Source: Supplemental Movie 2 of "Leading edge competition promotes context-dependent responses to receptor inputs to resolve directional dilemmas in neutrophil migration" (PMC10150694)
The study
The authors use microfluidic channels, live imaging and optogenetic receptor activation to study how neutrophil-like HL60 cells choose a direction when an obstacle offers two paths. The channels are 6 µm wide and 3 µm high, so a cell fills the cross-section, and cells enter following a gradient of the chemoattractant fMLF. An oval obstacle divides the channel into two equal branches that rejoin beyond it.

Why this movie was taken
It shows internal structures in a single differentiated HL60 cell, with no drug treatment mentioned, at such a fork. The nucleus is stained with Hoechst and the microtubules with SiR-tubulin. Panels, left to right: merged overlay (phase contrast, with nucleus apparently in cyan and microtubules in magenta), phase contrast, nucleus (grayscale), microtubules (grayscale). Phase contrast and epifluorescence, 100× objective. One image every 3 s; printed clock 0 to 147 s. Scale bar 10 µm.

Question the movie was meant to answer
How do the cell's shape, nucleus and microtubules behave when it meets a symmetric fork, and does anything about them relate to the path taken?

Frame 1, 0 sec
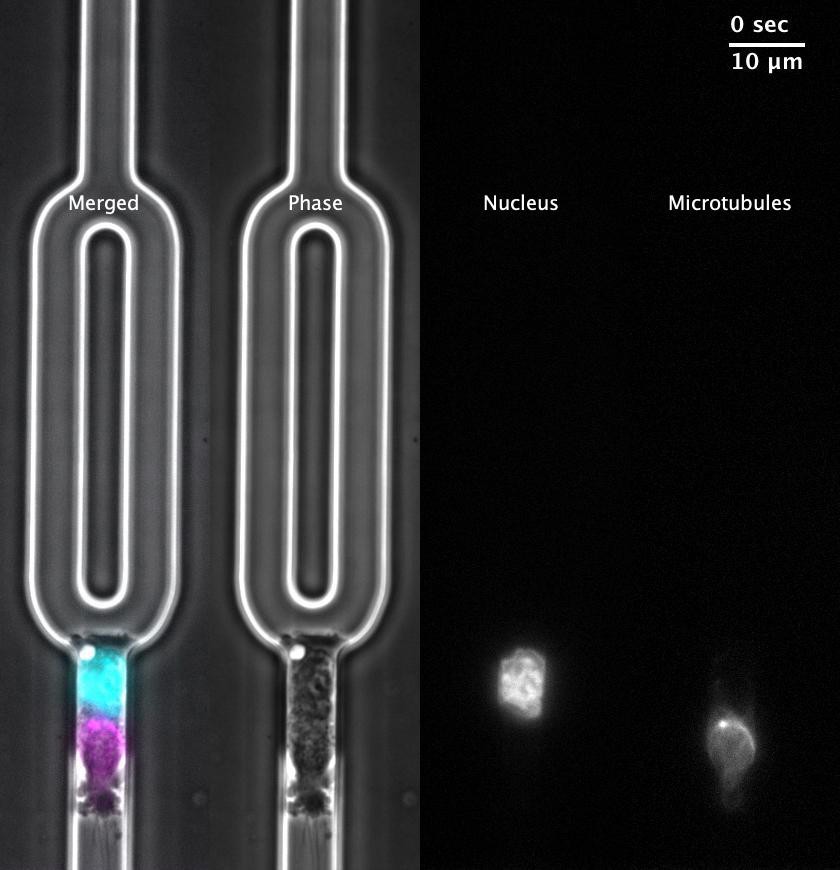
This differentiated HL60 cell is polarized and poised to choose, its front just reaching the mouth of the fork. Neutrophils generally advance by Cdc42- and Rac-driven actin assembly at the front, while RhoA and myosin II contract the rear [PMC8595366]. In a channel it fills, the cell has a single front. The obstacle will probably split that front in two, and with equal branches, geometry offers no obvious winner. The movie asks whether the nucleus or microtubules foreshadow the choice.

A thin, dark, organelle-poor band, likely the actin-rich leading edge, spans the channel only about 2 µm ahead of the Hoechst-stained nucleus, which is blocky and squeezed nearly wall to wall. SiR-tubulin labels an array behind the nucleus, tapering into the narrowed rear, with only faint signal along the nuclear flanks. Its brightest spot, probably the centrosome, sits just behind the nucleus, about 1.3 µm off the midline. This nucleus-first order is usual in migrating dendritic cells and T cells; in neutrophils the centrosome has been reported behind, between the lobes of, or ahead of the nucleus, and many slower non-leukocytes carry it ahead [PMC9179490]. Microtubules therefore barely reach the front that must choose. The pinched tail and fine trailing streaks, possibly retraction fibres, suggest active rear contraction, though one frame cannot show motion. Neither branch is occupied, and the off-centre spot alone predicts nothing yet.

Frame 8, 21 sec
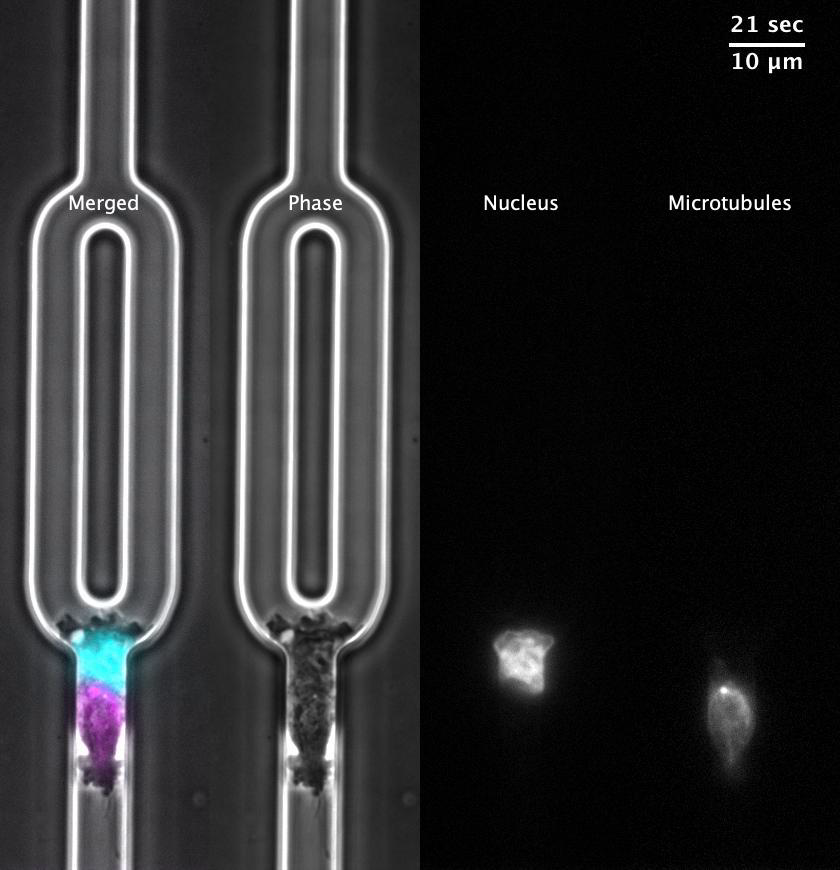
The cell has moved into the fork and is widening its single front toward both openings without committing to either. The dark, probably actin-rich front spreads sideways past the channel mouth to roughly 11 µm and nearly touches the obstacle, its two sides still close to equal. The rear advances about 3 µm in the same 21 s (8–9 µm/min), so retraction keeps pace with protrusion, consistent with the rear contraction suspected earlier.

The nucleus follows immediately: its leading face flares from about 6 to 8 µm as the walls diverge, the right corner bulging first and the left soon after. It is probably relaxing out of confinement and being pushed from behind, showing how readily the nucleus deforms. The brief right-first bulge is not yet a choice.

The bright, probable centrosome stays left of the midline and closes up on the nucleus's rear edge, while the tapered microtubule array remains behind it. No array enters the dividing front, so microtubules show no sign of steering it at this stage.

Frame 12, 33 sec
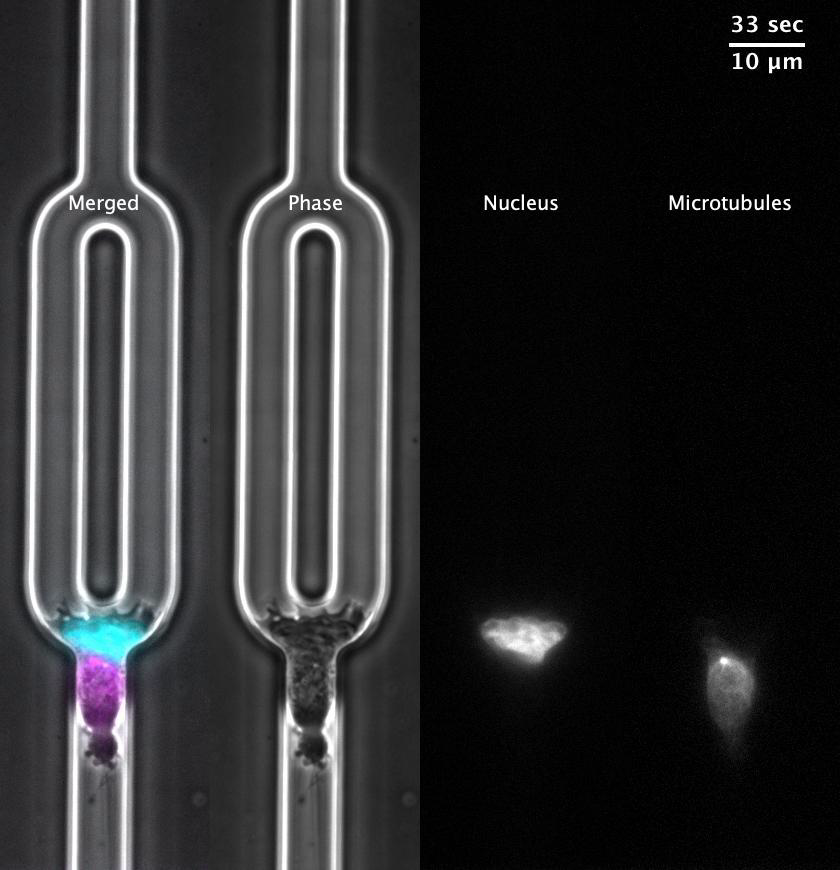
The cell is stalling at the obstacle while its rear catches up, so its contents pile into the junction. The ragged front gains little ground but puts small projections into both openings, at about the same height. Over the same 12 s the rear advances about 3.5 µm (roughly 17 µm/min, twice the earlier rate), and its tail narrows to a neck behind the main body, as expected if actomyosin is squeezing it forward.

The nucleus takes up this compression: its rear edge moves about 4 µm but its leading edge only about 1.5 µm, flattening it into a wedge about 11 µm wide and 6 µm long. Both corners now reach almost equally toward the branches, so the earlier right-first bulge was transient.

The probable centrosome keeps pace with the nuclear rear, still left of the midline, and faint microtubule signal extends ahead of it, mainly along the left flank. The main array remains behind, and that slight bias cannot yet be called predictive.

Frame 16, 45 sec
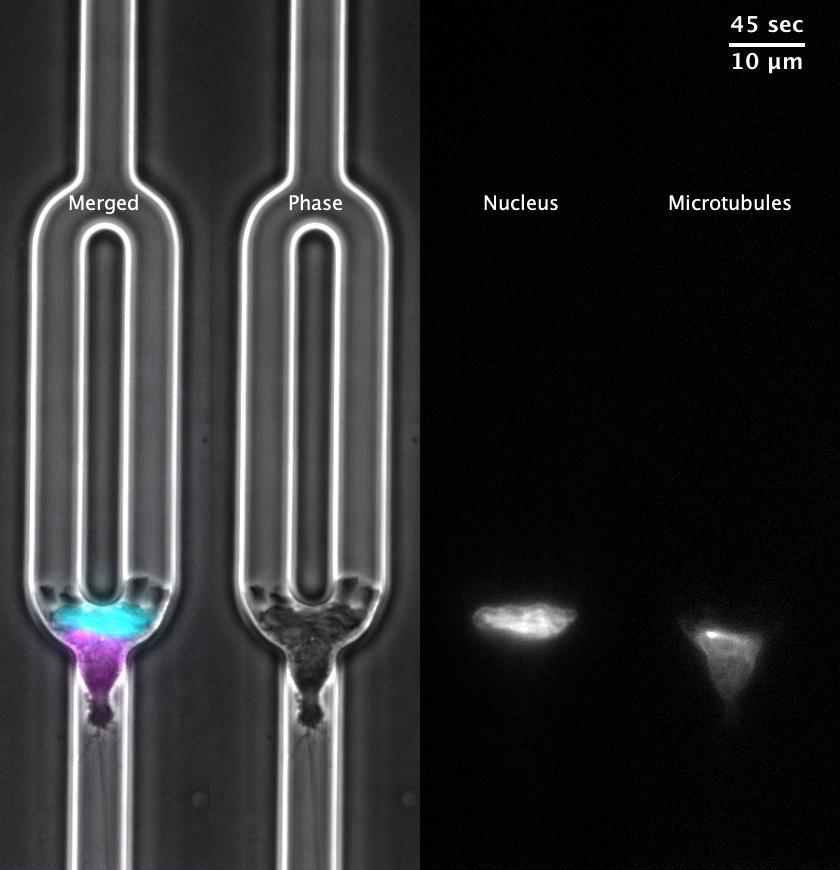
The cell commits to both branches at once: its single front has split around the obstacle into two fronts, still joined by one body. Each dark, probably actin-rich front now lies about 3 µm past the obstacle's near tip, the right slightly ahead and fuller, too small a lead to call a choice. The earlier stall was thus brief. The rear moves up about 5 µm in 12 s (roughly 24 µm/min), with the narrow neck and tail still following, so contraction probably keeps feeding cytoplasm forward.

The nucleus, caught between obstacle and advancing rear, flattens into a bar about 14 µm wide and under 5 µm thick, centred across the fork and favouring neither arm.

Microtubules are now spreading sideways behind it, their array changing from a teardrop to a triangle, left corner first, then right. The probable centrosome shifts about 1.5 µm further left and its bright signal elongates along the nuclear rear. Centrosome and leading front therefore lean opposite ways, which will test whether either predicts the path.

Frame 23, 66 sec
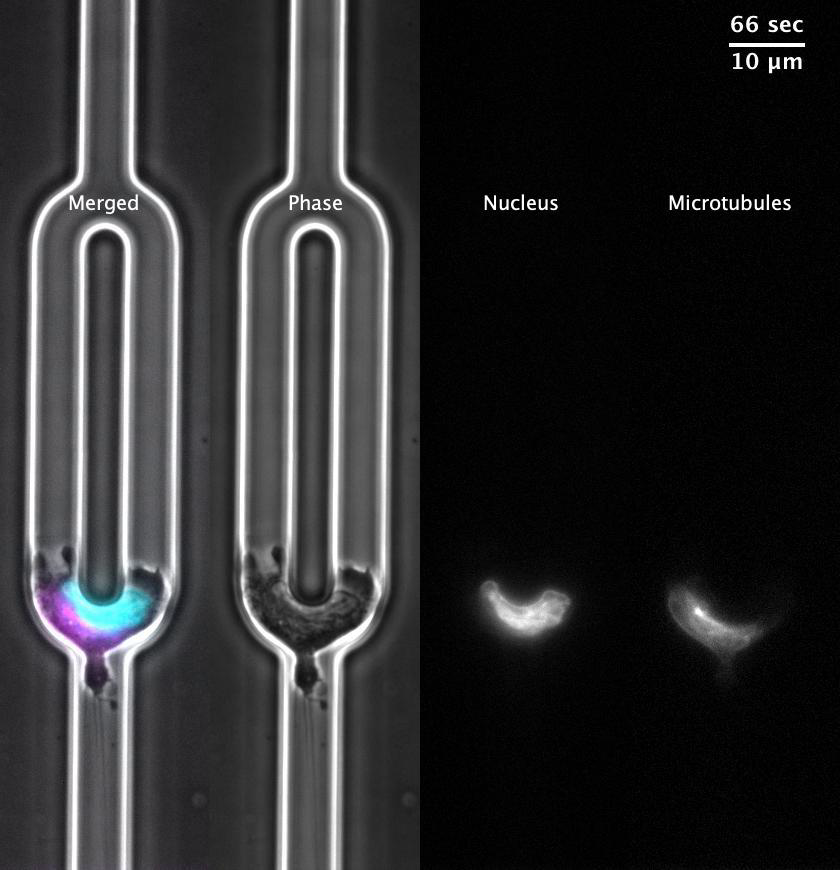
The cell's two fronts are now competing, and the lead has passed from right to left. The right front leads at first, then stalls by about 54–60 s and slips back slightly, its dark, probably actin-rich edge turning concave. The left front overtakes it at about 60 s, its projections ending roughly 3 µm ahead, so the early right lead was no choice. By 63–66 s the right side of the cell also begins to lift off the outer wall near the channel mouth. The rear gains about 5 µm but slows toward the end, leaving a knobbed tail on a retraction fibre.

The nucleus bends into a U around the obstacle and leans with whichever front leads. At 48–57 s its right horn is thicker and up to about 0.5 µm ahead, with nearly 60% of its area right of the midline. The horns draw level at about 60 s, and by 66 s the thin left horn is about 1 µm ahead while the area is evenly split. The nucleus therefore probably follows the fronts rather than picking between them.

Microtubules show a bias: about 80% of the tubulin signal is now left of the midline, between nucleus and outer wall. The probable centrosome is now about 4.5 µm left of the midline. It moved left even while the right front led and the nucleus leaned right, but cytoplasm flowing left later could also carry it. In dendritic cells, local microtubule loss in protrusions remote from the centrosome triggers contraction through RhoA [PMC7265309]; perhaps the poorly supplied right arm is similarly vulnerable.

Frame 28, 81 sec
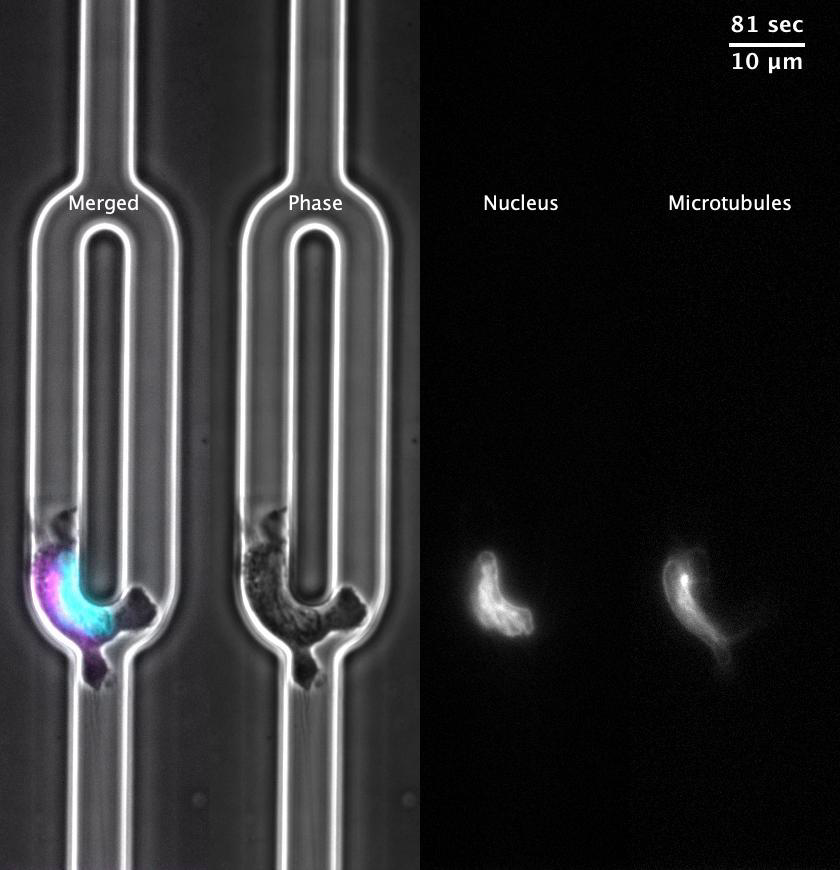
The cell has now chosen: the left arm wins and the right becomes a second, retracting rear. The left front gains about 5 µm in 15 s (roughly 20 µm/min), while the right front draws back about 3 µm. The right arm, already lifting off the outer wall, peels further and thins to a neck bearing a dark knob, probably through local actomyosin contraction. Myosin is unlabelled here, but in a myosin-labelled cell from the same study the signal faded from the original tail and then rose in the losing arm as it retracted. This cell's original tail likewise barely advances, so retraction has largely shifted to the losing arm.

The nucleus follows the decision. Its left horn climbs steadily by about 4 µm, while its right horn withdraws faster as the arm collapses, leaving it bent mostly into the left branch. It had leaned right while the right front led and turned left only as that front was overtaken, so its position did not foretell the choice.

The probable centrosome enters the left branch beside the nucleus, with the array reaching about the nuclear tip but well short of the front. Only faint strands reach toward the right arm and tail, consistent with microtubule-poor arms being prone to retract, but not proof.

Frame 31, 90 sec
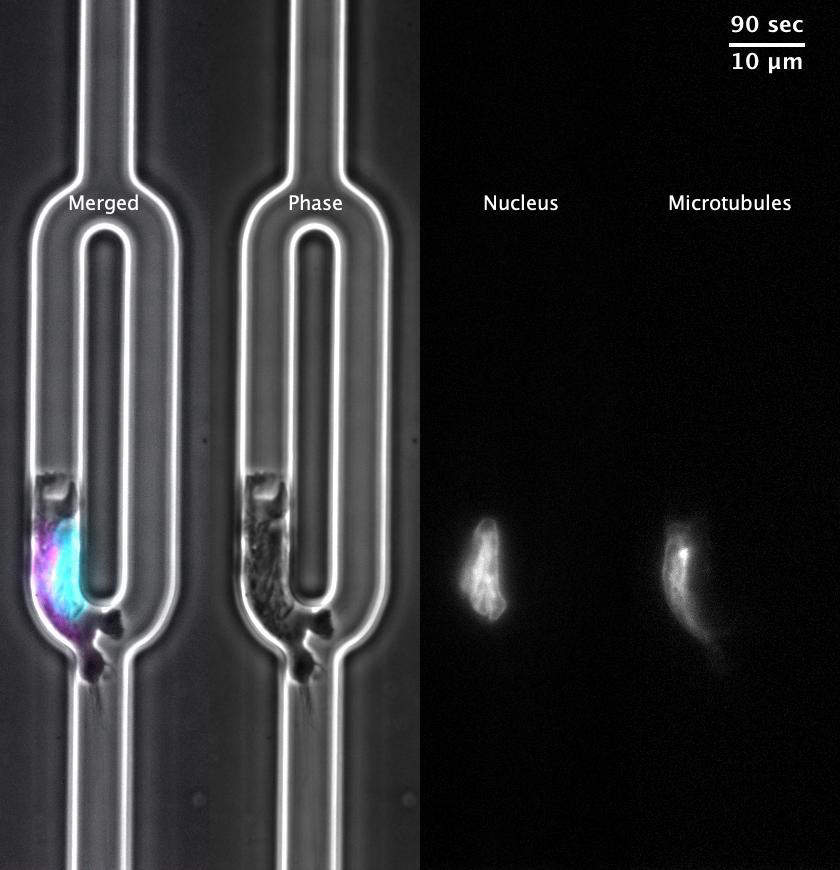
The cell is consolidating its choice: the left arm has become its only active front, and the right arm is being withdrawn as a second tail. A faint, thin sheet already spans the branch ahead of the left front's dense projections. Over 9 s its edge gains about 3 µm (roughly 20 µm/min, unchanged), while the dense projections gain about 5 µm, catching up and filling the branch. The right arm shortens by 3–4 µm into a small dark knob on a thin neck. Because the outermost edge does not speed up as the right arm shrinks, cytoplasm squeezed from the loser probably does not set the pace of advance, though it may help fill the winner; actin assembly probably drives the edge itself. The original tail advances only about 1 µm, rounding up on trailing retraction fibres.

The nucleus pulls its lower, right-pointing end out of the junction and straightens from an L into a spindle about 13 µm long, nearly all in the left branch.

The probable centrosome advances about 3 µm beside it, slightly less than the nuclear tip, and lies about 4 µm behind that tip. Microtubules still stop roughly 6 µm short of the front, and the faint strand toward the right arm fades as that arm retracts.

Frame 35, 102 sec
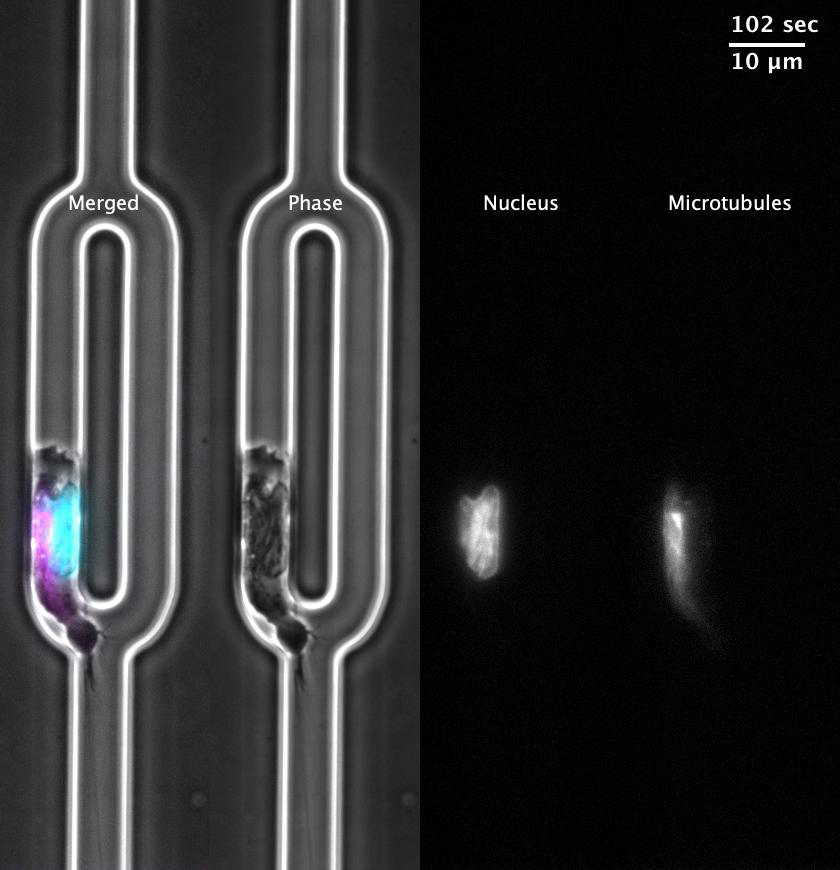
The cell is turning back into a migrating cell with one front and one rear. The losing arm's knob shrinks against the obstacle to a thin thread by 99 s and is absorbed into the rear of the cell by about 102 s, leaving one rounded tail with small spikes and trailing fibres. That tail, nearly stationary before, now advances about 4 µm in 12 s, so contraction is probably concentrated again at one rear. The left front gains about 3.5 µm (roughly 17–18 µm/min), close to its earlier pace, so losing the second arm barely changes the rate of protrusion.

The nucleus moves wholly into the straight branch, its rear gaining slightly more than its tip, and shortens to about 12.5 µm while broadening. Its front becomes notched as the outer shoulder catches up, consistent with a soft, lobed nucleus being pushed from behind.

The probable centrosome keeps pace about 4 µm behind the nuclear tip, still beside the nucleus. Microtubules trail toward the tail and still end about 5 µm short of the front.

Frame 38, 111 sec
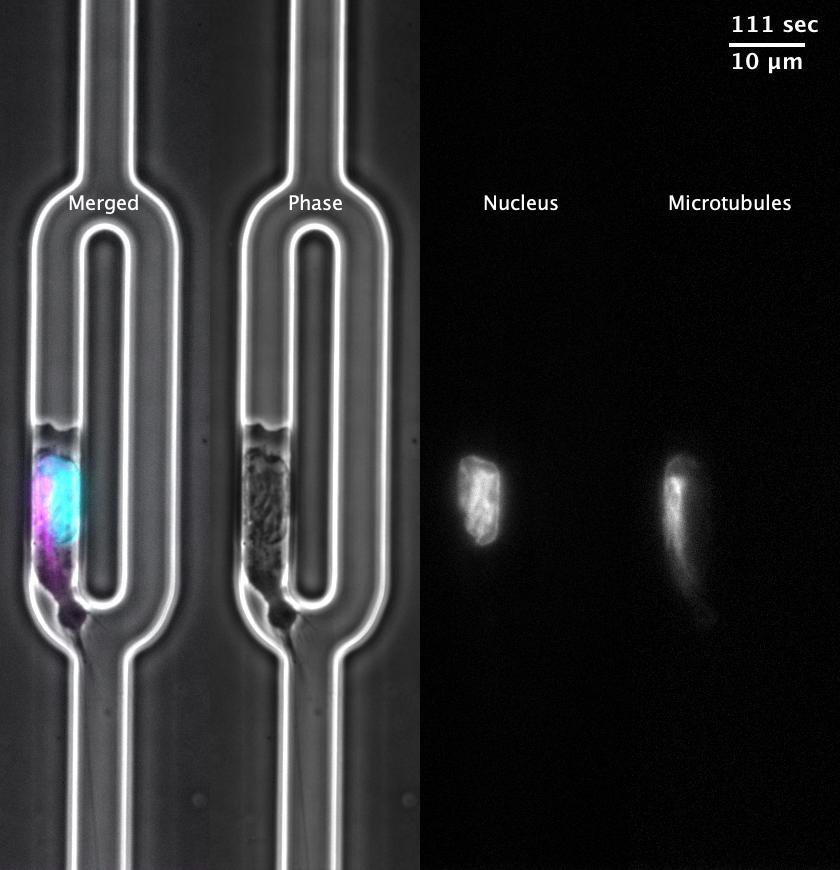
The cell is now crawling up its chosen branch as a single polarized unit. The front gains about 3 µm in 9 s (roughly 20 µm/min) and the knobbed tail follows at nearly the same rate. Protrusion and retraction are therefore roughly balanced without the second arm. The ragged leading edge evens out across the branch, and the rear narrows to a neck beside the obstacle, peeled from the outer wall, probably by actomyosin tension.

The nucleus moves faster, about 4 µm, cutting its gap to the front from 5 to 4 µm. Its notch evens into two lobes and then closes, so that dent was a passing deformation.

The probable centrosome advances about 5 µm, still beside the nucleus but now only about 3 µm behind its tip. Faint microtubules arch around the nuclear front, yet none visibly enters the leading edge. This rearrangement follows the choice, so it cannot explain it.

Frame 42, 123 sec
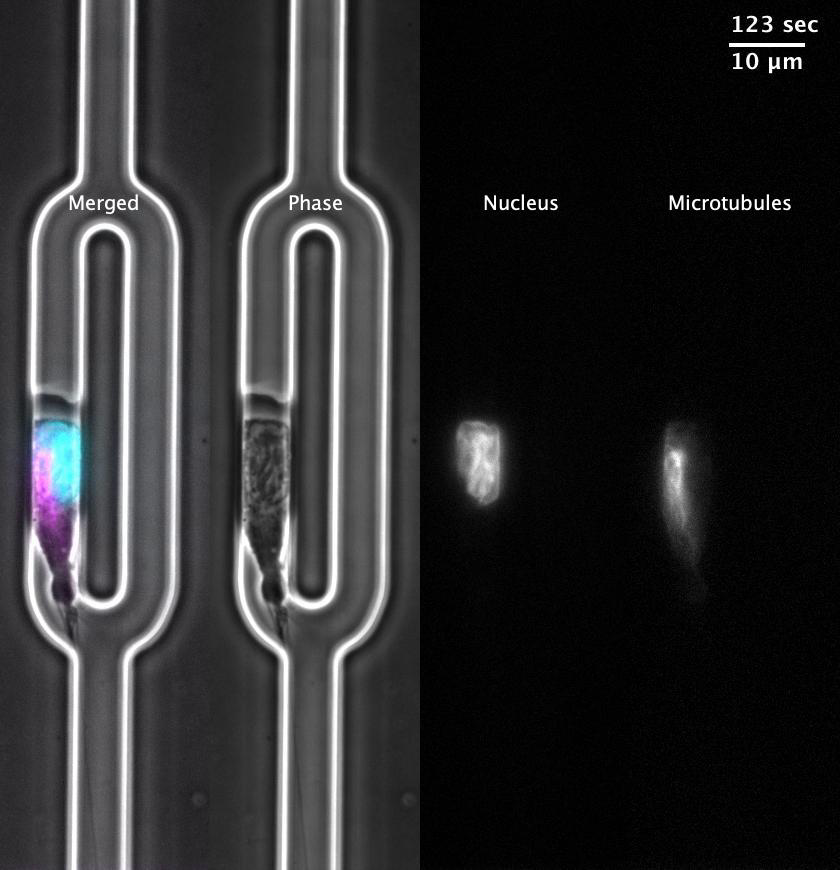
The cell keeps crawling with one front and one rear, and it is now clearing the junction entirely. The front gains about 4 µm in 12 s (roughly 21 µm/min, steady) and the tail knob slightly less, moving off the junction into the chosen branch. No protrusion re-forms in the lost branch, so the choice holds. The rear body now tapers symmetrically, peeled from both walls, while the knob narrows and trailing fibres lag behind. Rear contraction is probably squeezing the last cytoplasm forward as adhesions release.

The nucleus shortens from about 11.5 to 11 µm, its rear gaining slightly more than its tip, consistent with a push from behind. Its front notch reopens briefly at 114 s, then flattens, so the dent fluctuates rather than closing for good.

The probable centrosome advances only about 3.5 µm and slips to about 4 µm behind the nuclear tip, so its earlier gain was not a trend. The microtubule array broadens behind the nucleus and follows the tapering rear, leaving the front visibly microtubule-free.

